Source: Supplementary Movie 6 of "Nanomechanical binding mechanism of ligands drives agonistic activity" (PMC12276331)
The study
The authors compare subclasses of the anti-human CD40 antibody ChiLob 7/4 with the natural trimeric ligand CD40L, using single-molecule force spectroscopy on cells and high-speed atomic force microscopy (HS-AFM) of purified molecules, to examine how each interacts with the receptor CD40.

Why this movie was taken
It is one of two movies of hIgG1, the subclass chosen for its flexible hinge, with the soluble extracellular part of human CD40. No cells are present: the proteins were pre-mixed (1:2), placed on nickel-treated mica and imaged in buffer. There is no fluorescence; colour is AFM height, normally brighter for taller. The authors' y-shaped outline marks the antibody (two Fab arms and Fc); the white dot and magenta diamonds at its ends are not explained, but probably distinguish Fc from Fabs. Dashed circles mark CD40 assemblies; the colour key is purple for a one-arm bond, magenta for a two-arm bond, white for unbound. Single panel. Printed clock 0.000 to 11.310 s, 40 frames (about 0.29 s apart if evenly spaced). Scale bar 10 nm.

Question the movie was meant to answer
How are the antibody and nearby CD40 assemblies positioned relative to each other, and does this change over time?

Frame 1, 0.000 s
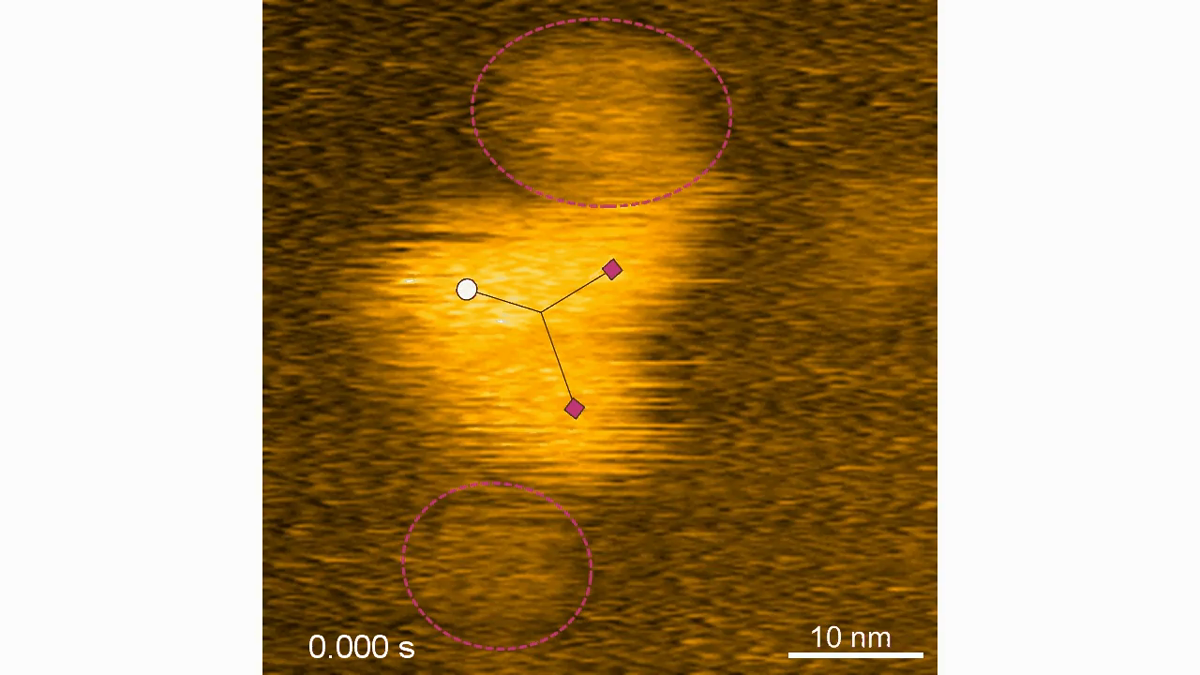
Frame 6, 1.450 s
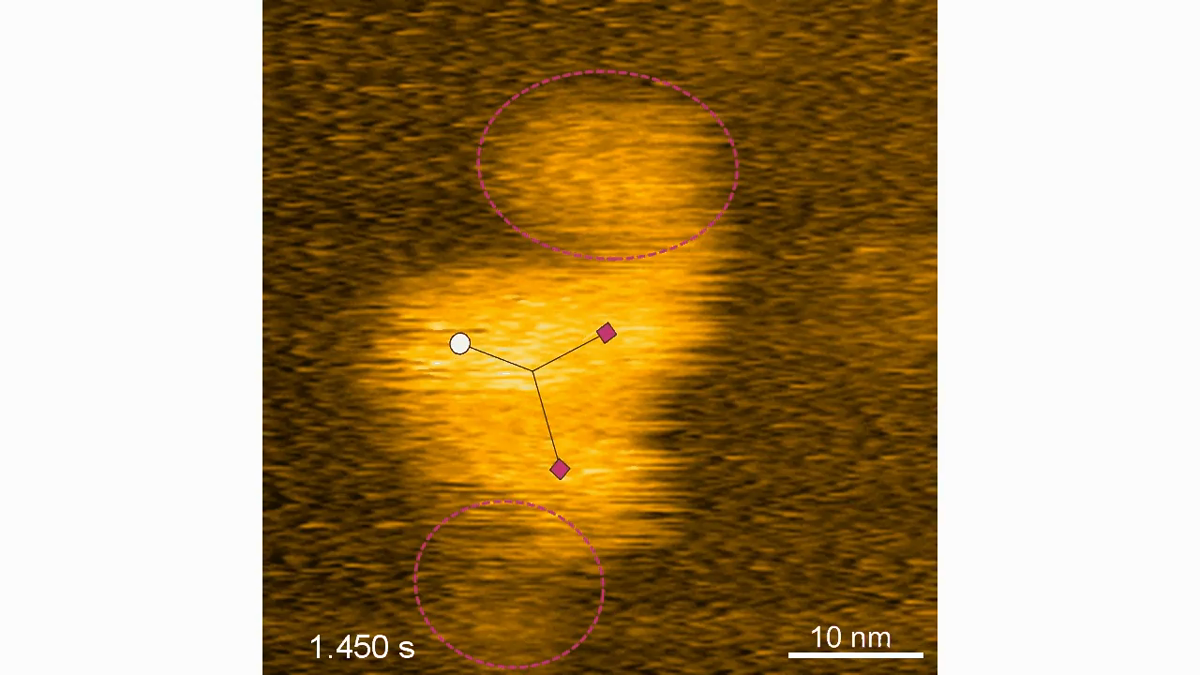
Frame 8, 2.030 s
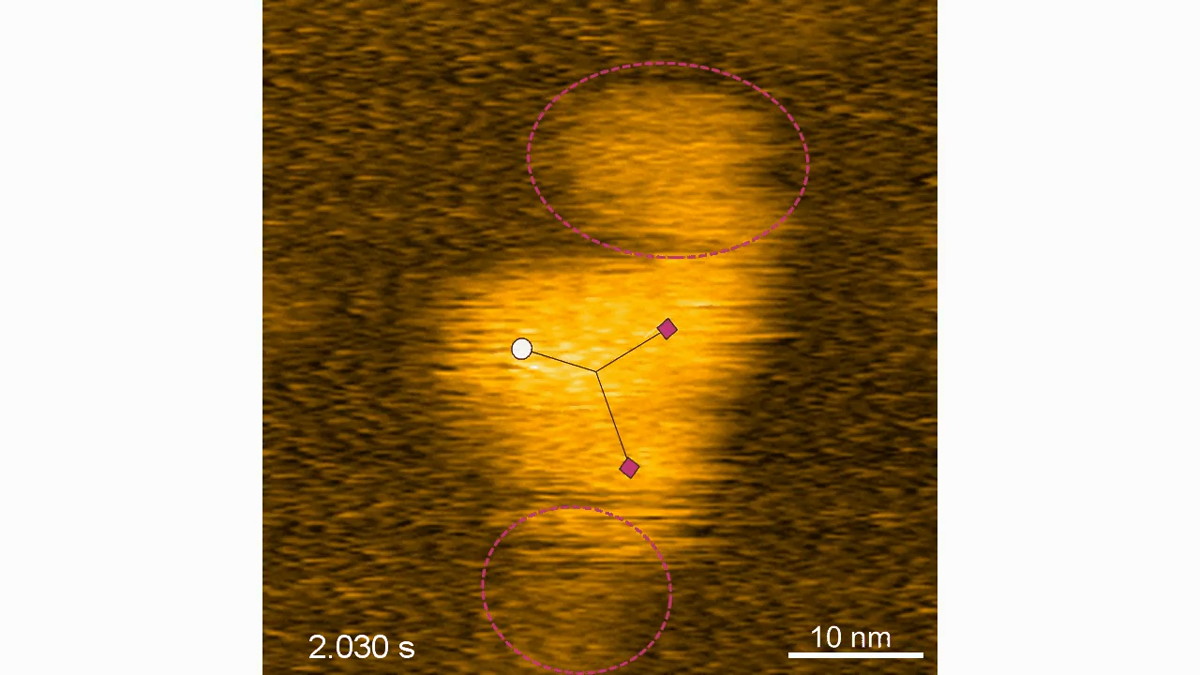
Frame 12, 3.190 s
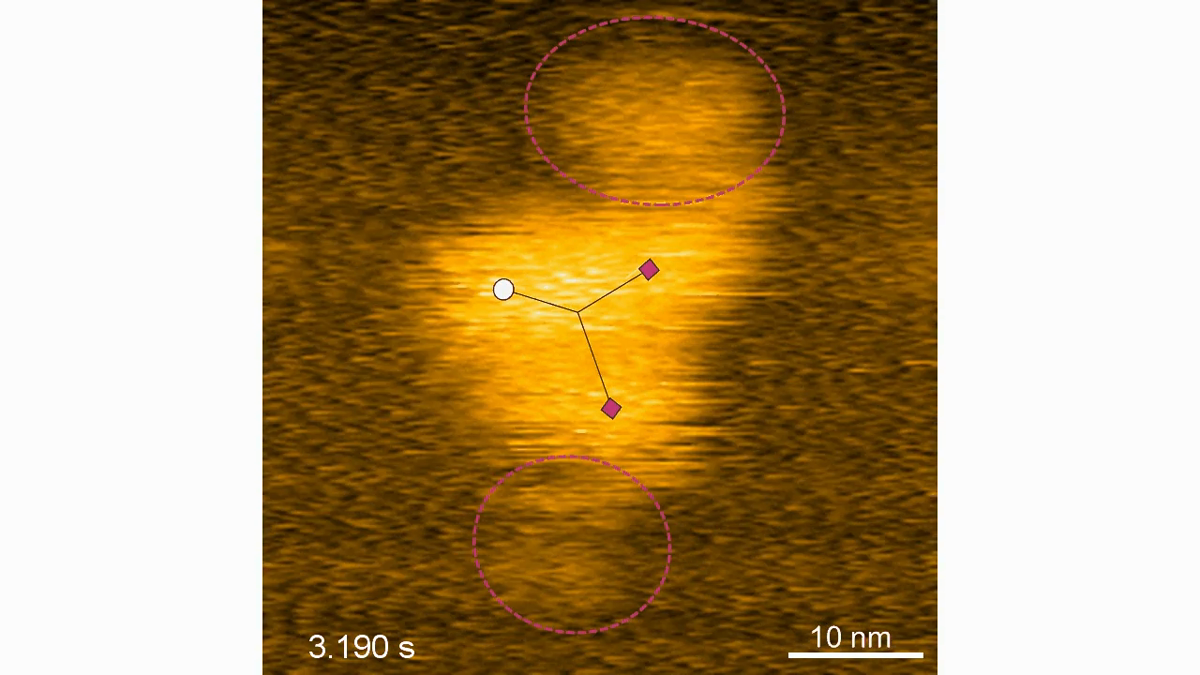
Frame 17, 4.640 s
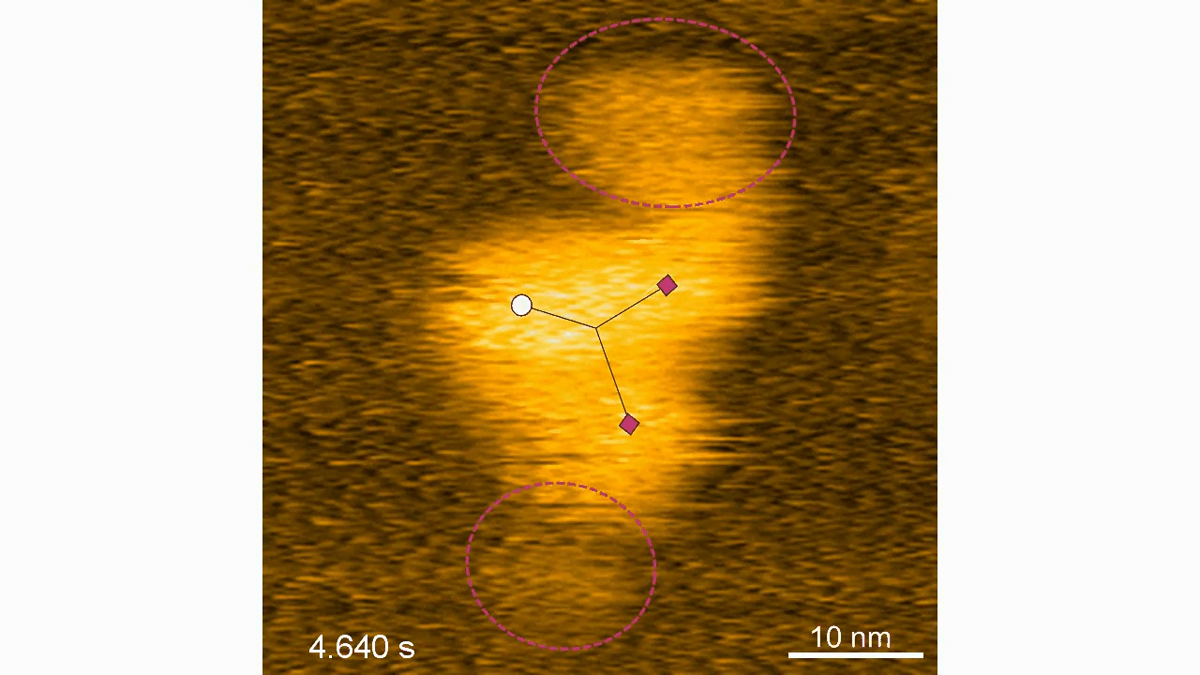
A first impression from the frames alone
An unassigned neighbour keeps its distance from the antibody as well as the lower CD40 does, giving an internal control against reading proximity as binding. Seen: a faint raised patch lies about 27-29 nm from the antibody centre in frames 1-6. A patch in almost the same relative place returns in frames 34-40, clearest in frame 38. It is about as low and diffuse as the lower CD40 assembly, yet the authors never outline or score it. Inference: if it is the same object, something too far away for a Fab to hold stays put for about 11 s through adsorption alone. The lower CD40 holding 18-19 nm from the antibody then says nothing about a bond. Upper Fab bound, with the lower Fab free beside an adsorbed CD40, would fit all frames, so the complex may be one-arm bound throughout.

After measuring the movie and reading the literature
Unmarked bystander stays as still as "bound" receptors
In three of five antibody movies, a receptor-like patch too far away for the antibody to hold stays in place about as steadily as patches scored as bound, so a constant position beside the antibody does not by itself show a bond.

The decisive tests, a non-binding antibody and raw heights, cannot be run on these files. What can be asked is how much weight a patch's constant position beside an antibody will bear.

In Movie 6 a low, unmarked patch lies 26.9 nm from the antibody's hub, past a Fab's reach. It is seen in frames 1-6, partly in most of frames 8-23, and again in frames 34-40, within 0.8 nm of its first place, while the antibody drifts 19-20 nm across the image. Its scatter relative to the antibody is 0.62/0.56 nm (y/x), against 0.69/0.26 nm for the lower CD40 in the same frames. Stationary test patches give 0.55-0.70/0.34-0.38 and 0.56-0.63/0.25-0.26 nm respectively. Both are essentially still, though the neighbour is slightly less so in x, and it dims late.

A distant, unmarked patch also stays put in Movie 3 (40 frames) and Movie 5 (56 frames in view), where empty sites give no stable position. That is 3 of 5 antibody movies. Movie 7's patch is nearer, and Movie 4 has none.

Movie 4 supplies another comparison: one assembly, scored unbound in 5 of 40 frames, in two episodes. Its position changes by -0.35 nm (-1.12 to 0.37) in y and 0.12 nm in x, while the Fab edge draws back 1.25 nm (p=0.025). The score follows the Fab, not the CD40. This cuts both ways: the receptor looks surface-held, but contact by the Fab may still be a genuine sign of binding.

In Movie 6, frame 20 is scored unbound with the lower patch in place, and frame 26 when it lies outside the image.

What is seen is that patches stay put. That nickel-treated mica holds them is inferred, though the authors themselves call CD40 surface-immobilized. That the unmarked patches are CD40 is assumed. The bonds are not disproved: the lower CD40 meets the antibody's edge and the neighbour does not, scored patches are sometimes slightly stiller, and force and SPR data support bivalency separately. One-arm binding is not shown either, because the upper assembly is just as still.

Fig. 2, whose dark display hides the neighbours, Fig. 5 and the supplements read do not discuss this. The nearest work opened, DNA-origami epitopes, avoids random adsorption by design. New here is only an internal control for these movies: a useful caution, not new biology.

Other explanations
1. Lower CD40 is bound by the second Fab and the neighbour is merely adsorbed. Fits all frames. For: the lower CD40 touches the antibody's edge and the neighbour does not; its x scatter is smaller. Position cannot separate this from adsorption. About 45% in at least some frames; compatible with the main explanation.

2. Flattening artefact. Against: own edges in both directions, and a fixed place while the antibody crosses the field; Methods describe three-point levelling. For: background tilt varies. About 4%.

3. Different object at the end of Movie 6. For: dimmer late, and a gap in view of about 9 frames. Against: partial views between and a 0.8 nm match. About 7%. Movies 3 and 5 do not depend on it.

4. Double-tip ghost. For: the authors suspect CD40 on the tip. Against: compact shape, different offsets in different movies, and no matching ghost of the tall edge object in Movie 3. About 7% for Movie 6.

5. Neighbour is not CD40. Height alone cannot tell. Would weaken the like-for-like comparison. About 20%.

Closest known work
Nearest opened: PMC7305102. IgG on DNA-origami epitopes by HS-AFM; says the origami prevents "random adsorption on mica", and reads blurred IgG at 20 nm spacing as probably one-arm bound. Same: adsorption and limited Fab reach are recognised. Differs: it designs the problem out. Left as new: an internal control within the CD40 movies themselves.

- PMC6697678 (opened): IgG1 on His-tagged FcγRIIIa on Ni-mica, scored by molecules arriving and leaving (about 1 s), not by two adsorbed objects staying close.
- PMC7496922 (opened): the HS-AFM tip disrupts streptavidin-biotin; a different measurement problem.
- PMC6964798 (opening of abstract only): non-specific protein binding to the substrate obscures AFM of DNA-protein interactions.
- PMC12276331: the source, and the only CD40/ChiLob HS-AFM paper my search found.

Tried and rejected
- Lower CD40 against lower Fab movement in Movie 6: r -0.26/0.16 (neighbour -0.18/0.08; lower against neighbour -0.19/-0.39). Fab movement is at the noise floor, so uninformative.
- Movie 7 as a distance control: rejected, 16.7 nm is close to the 15.5 nm scored bound in Movie 4. It also moves up to 1.6 nm and its contrast falls to 11.6 in frame 8.
- Movie 4 p=0.002 for the Fab edge: replaced, as it treated frames as independent; now p=0.025 by circular shift.
- First Movie 4 gap-height test: 89 against 83, p=0.04, lower in unbound frames, in line with the Fab edge.
- Faint patch left of the antibody in frames 8-13 and 27-31: could be flattening; not used.
- Chance estimate, 2.3 assemblies expected 14-24 nm from any point, uses the CD40-only density of Fig. 2a; not measured in the mixed sample.
- True heights: no height bar in the movies.

